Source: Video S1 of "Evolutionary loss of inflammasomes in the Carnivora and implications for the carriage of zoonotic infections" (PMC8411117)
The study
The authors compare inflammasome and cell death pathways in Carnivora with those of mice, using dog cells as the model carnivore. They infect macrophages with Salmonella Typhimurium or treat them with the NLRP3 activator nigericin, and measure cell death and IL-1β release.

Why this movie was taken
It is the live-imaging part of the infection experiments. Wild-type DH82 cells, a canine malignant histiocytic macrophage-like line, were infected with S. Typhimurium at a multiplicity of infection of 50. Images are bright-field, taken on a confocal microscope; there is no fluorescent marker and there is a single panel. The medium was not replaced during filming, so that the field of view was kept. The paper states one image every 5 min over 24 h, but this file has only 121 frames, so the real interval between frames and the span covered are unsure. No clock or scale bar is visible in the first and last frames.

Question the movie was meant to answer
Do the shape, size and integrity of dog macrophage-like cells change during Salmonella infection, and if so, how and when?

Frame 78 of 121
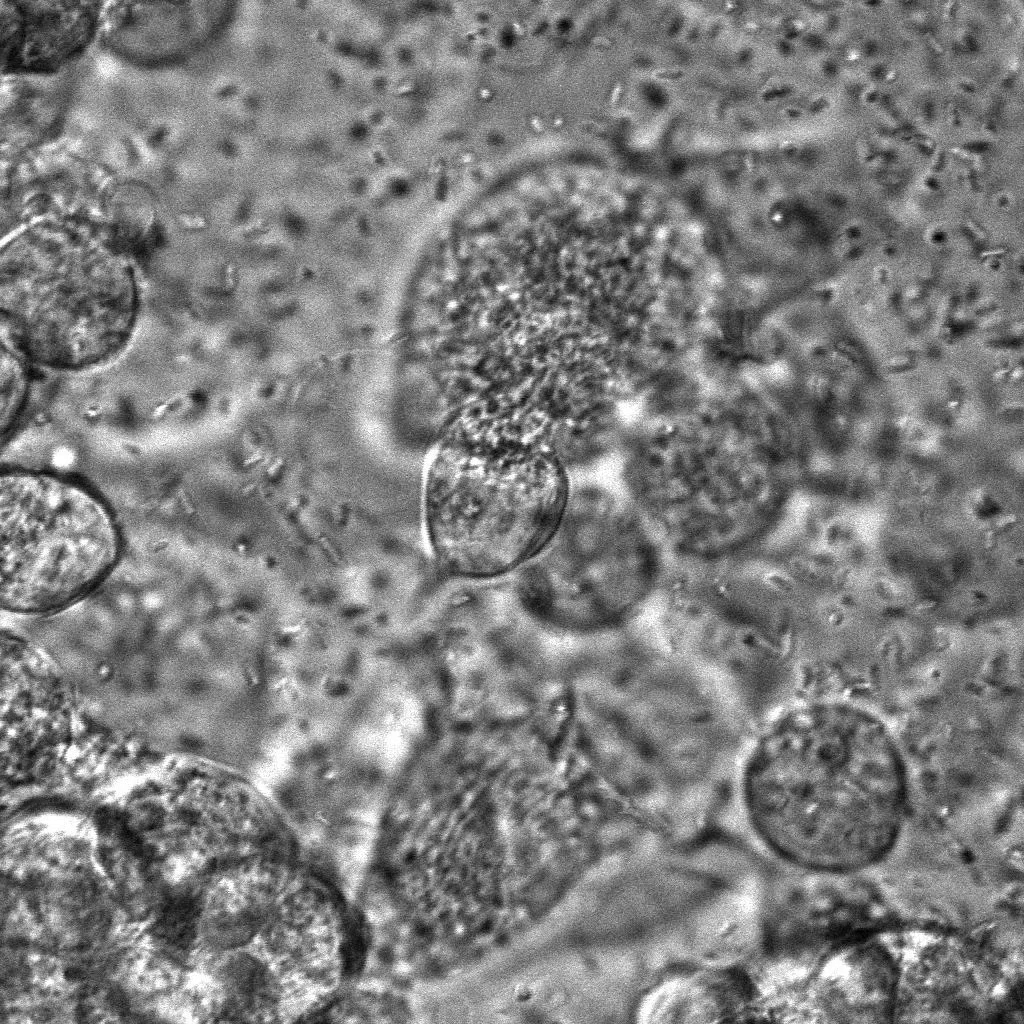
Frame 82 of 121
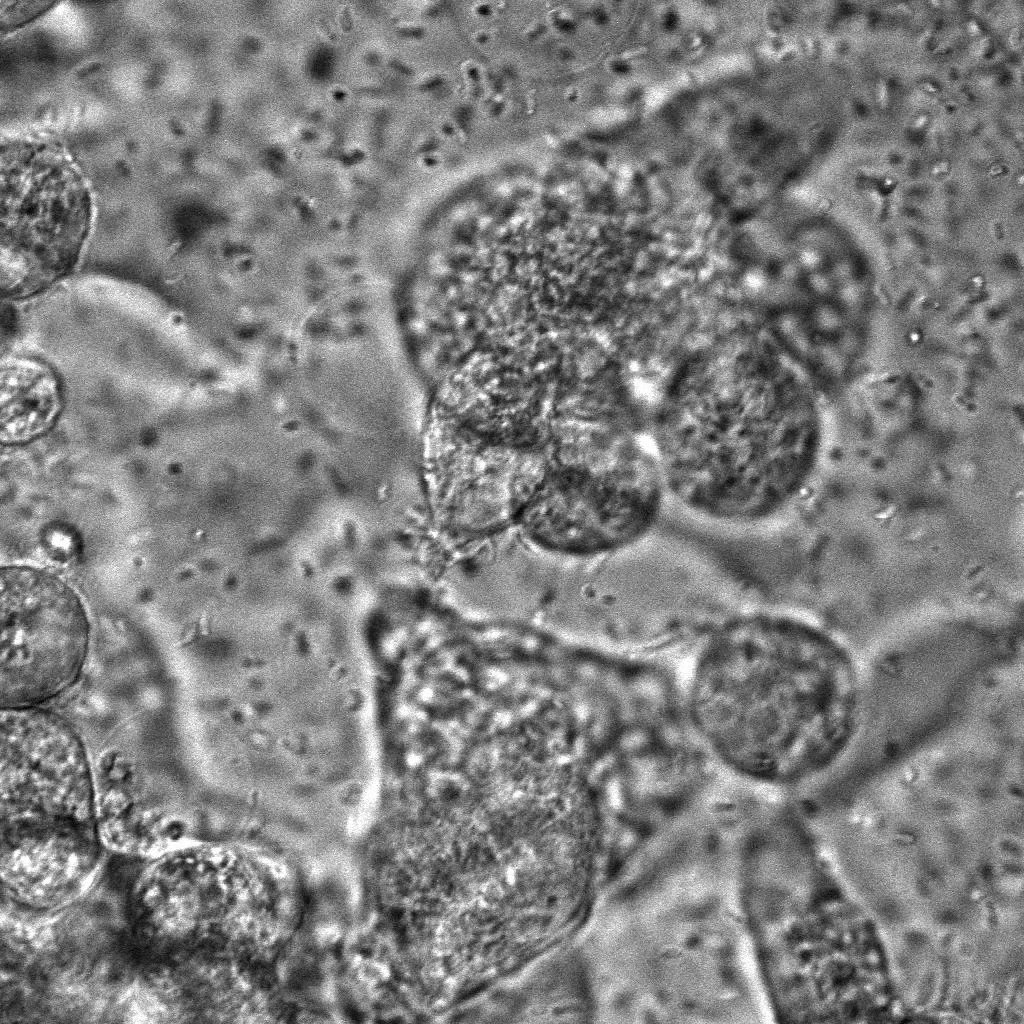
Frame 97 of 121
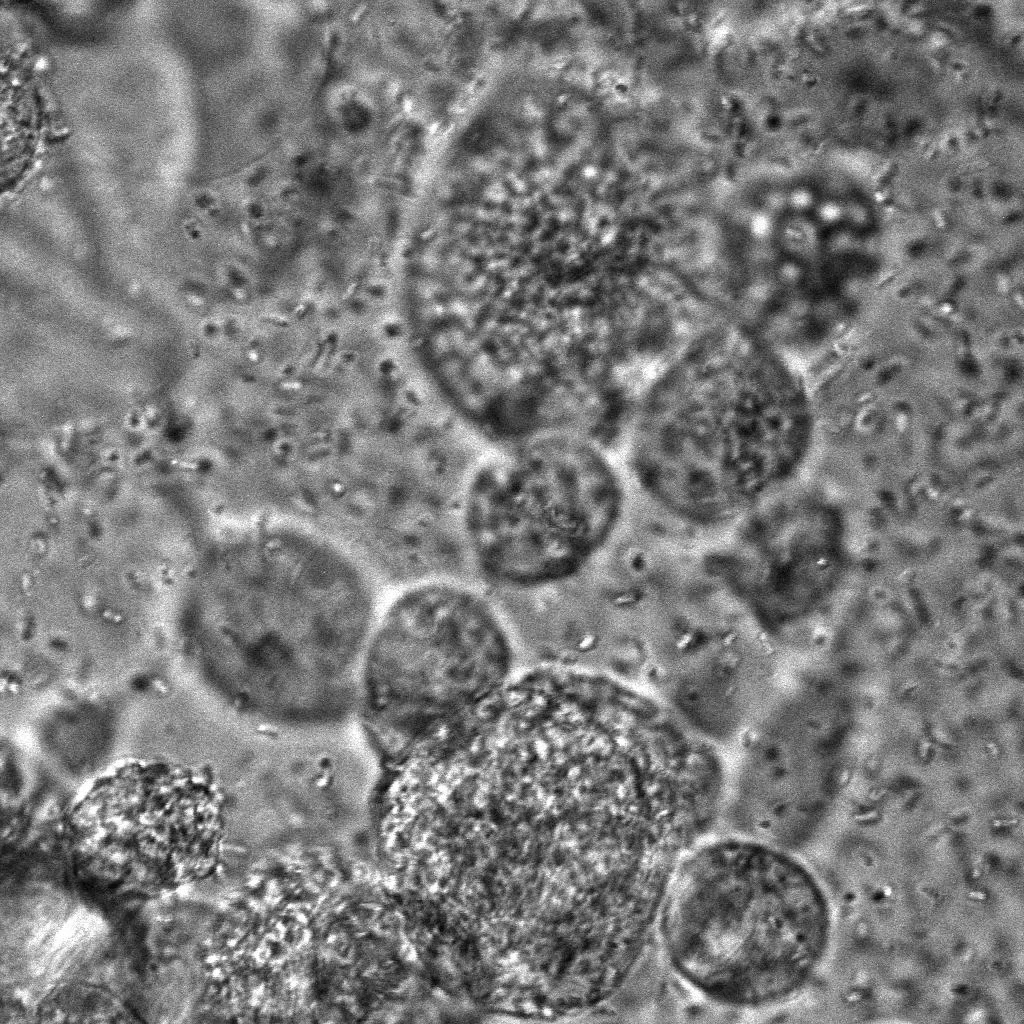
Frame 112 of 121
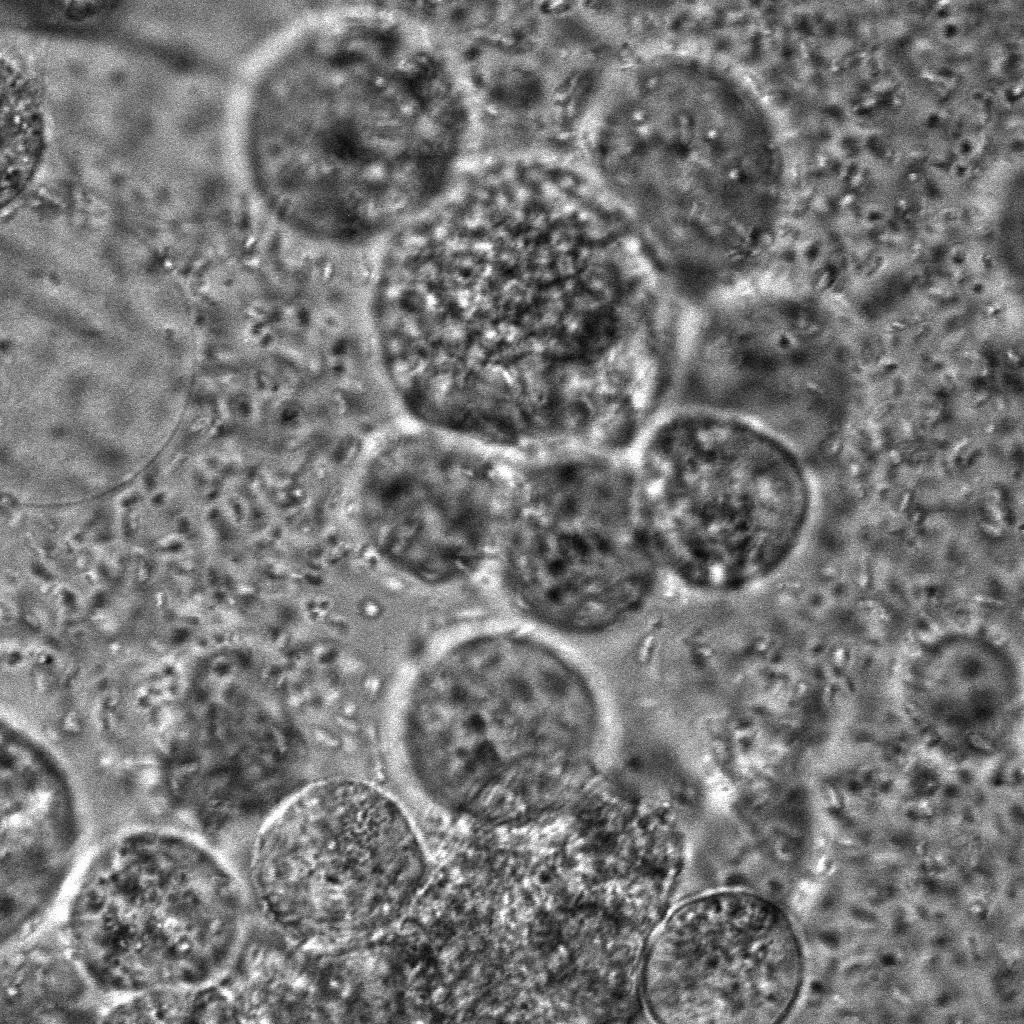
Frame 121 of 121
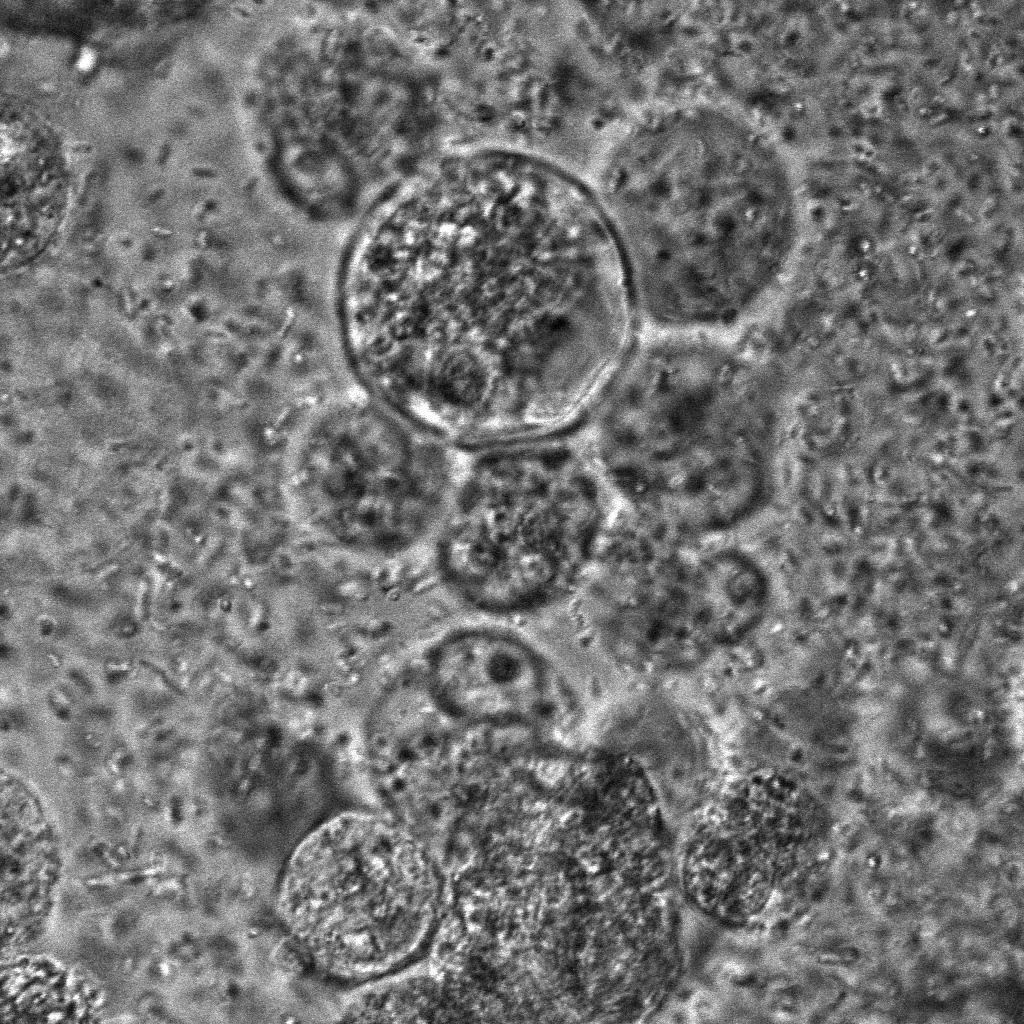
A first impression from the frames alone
Very large clear spheres with hair-thin outlines persist for dozens of frames and keep bacteria out. Seen: thin circular outlines appear at about 83-86, the larger ones much wider than rounded neighbours. Their interiors are nearly empty while rods crowd outside, and one remains visible past 110. Inference: these are membrane balloons lifted from lytically injured cells. Their persistence while largely excluding bacteria implies a membrane with no bacterium-sized hole long after cytoplasmic contrast is lost. Known: when NINJ1 is absent, dying mouse macrophages can keep a ballooned, unruptured membrane. A similar failure of final rupture in some dog cells is speculative. No parent cell was followed into a balloon.

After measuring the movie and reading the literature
Two giant clear bubbles largely exclude bacteria
In one movie of dog macrophage-like cells overrun by Salmonella, two hair-thin, nearly empty spheres, about twice as wide as the rounded cells beside them, stay largely free of the surrounding bacteria for about 25 to 30 frames; what made them is untested.

What the movie cannot test comes first: there is no membrane dye, tracer, depth stack or protein stain, and no uninfected movie. Cause and mechanism are therefore open.

The observation itself holds for two large spheres in one field. Late in infection, with free Salmonella filling the medium, B1 at the top left and B2 at mid-left show rims a few pixels wide and radii of mostly 140-155 px, about twice that of rounded neighbours by eye. Clear frames beat random ring fits, but B2 fits strongly in only 18 of 38 frames.

Counted in every frame, bacterium-sized spots are fewer inside B1 than outside in 26 of 26 frames, with a median ratio of 0.05. B2 is lower inside in 37 of 38, but its median ratio is only 0.30, and control masks before any balloon sometimes reach 0.3. B2's case rests on its well-fitted frames 108-113, with 2-3 spots inside against 24-36 outside, and on a fixed patch that stays at 0-5 in 30 of 30 frames while the free medium climbs past 30. Such empty windows are rare elsewhere. Against this, frame 83 shows a ring without exclusion, B1's patch was already sparse beforehand, B2's patch partly refills at frames 115-121, and a smaller third ring gives mixed counts.

The best reading is a fluid-filled membrane blister or cell ghost. A smooth dome beside a small granular body at frame 81 precedes the B2 ring, so that body is a candidate parent, though it lies partly outside the field. B2 seems to enlarge, but its radius also follows focus, so swelling is not shown. Exclusion implies no lasting bacterium-sized opening while the sphere is clean; smaller pores remain possible. Thin circular rims crossing over flat-cell ridges argue against lamella edges, and the lack of a dark border against air bubbles.

A NINJ1 failure is speculation. The authors report dye uptake without lysis, a locked swollen phase and late rupture, compare this with NINJ1 loss and note that carnivores keep NINJ1. The empty spheres are not described in the passages read, though Figure 5C contains an unlabelled clear patch. The nigericin movie shows swollen ghosts with remnants and cannot test exclusion.

Persistent ballooning of macrophages is known when NINJ1 is absent or blocked. What is left is small: two examples in infected dog cells, where free bacteria act as an accidental size probe.

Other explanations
1. Air bubble, about 2%. For: round and empty. Against: no thick dark refractive border, interior brightness equal to medium, underlying structures visible through it.

2. Edge or cover of a flat spread cell, about 8%. For: spread cells share the region, and B1's patch was already sparse before the ring. Against: those edges are broad and irregular while the rings are thin, circular and cross over them.

3. Optical ring or fitting artefact, under 3%. For: many B2 frames fit no better than random positions. Against: the clear frames beat the null and the fixed patch needs no fit.

4. Clear vacuole or blister shed by a cell rather than lifted plasma membrane, about 12%. For: known on malignant histiocytes (PMC2025512), DH82's lineage. Against: those are far smaller; nothing here separates the two.

As to cause, secondary necrosis or oncosis from overgrowth and unreplaced medium explains such blisters as well as gasdermin-dependent ballooning does; not separable here.

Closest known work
Nearest: PMC9754625 (opened). Pyroptotic mouse and human macrophages with NINJ1 knockout or silencing, or given glycine, keep a ballooned membrane, seen with FM dyes and retained LDH. Same: persistent macrophage balloons. Differs: defined trigger and block, no bacteria outside, not dog cells. What is left as new: two such-looking spheres in infected dog cells, with free bacteria acting as an accidental micron-sized probe.

PMC10611922 (opened): pyroptotic mouse macrophages release soluble proteins but retain organelles. Same: a barrier to large objects. Differs: retention from inside, biochemical.

PMC2025512 (opened): clear fluid-filled blisters on malignant histiocytes. Differs: human, uninfected, small, static.

PMC8547626 (opened): Card19-lxcn macrophages with disrupted NINJ1 resist lysis after Salmonella. No giant bacteria-free balloons in the passages read.

PMC12401683 (opened): NINJ1 controls lysis of apoptotic bodies; different structure.

Kayagaki 2021, the original NINJ1 report: not opened.

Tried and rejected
Osmotic growth of B2: withdrawn, because radius also tracks focus (r = 0.85). Exclusion by the third small ring: measured, inconsistent. An earlier summary using hand-picked well-fitted frames overstated B2; replaced by all frames. Air bubble, lamella edge and random ring: disfavoured. Conversion to hours from Figure 5C: labels inconsistent, dropped. B1 after about frame 110: fit near null, not counted. Parent of B2: one candidate only. Searches for Salmonella-linked giant balloons gave no direct match.

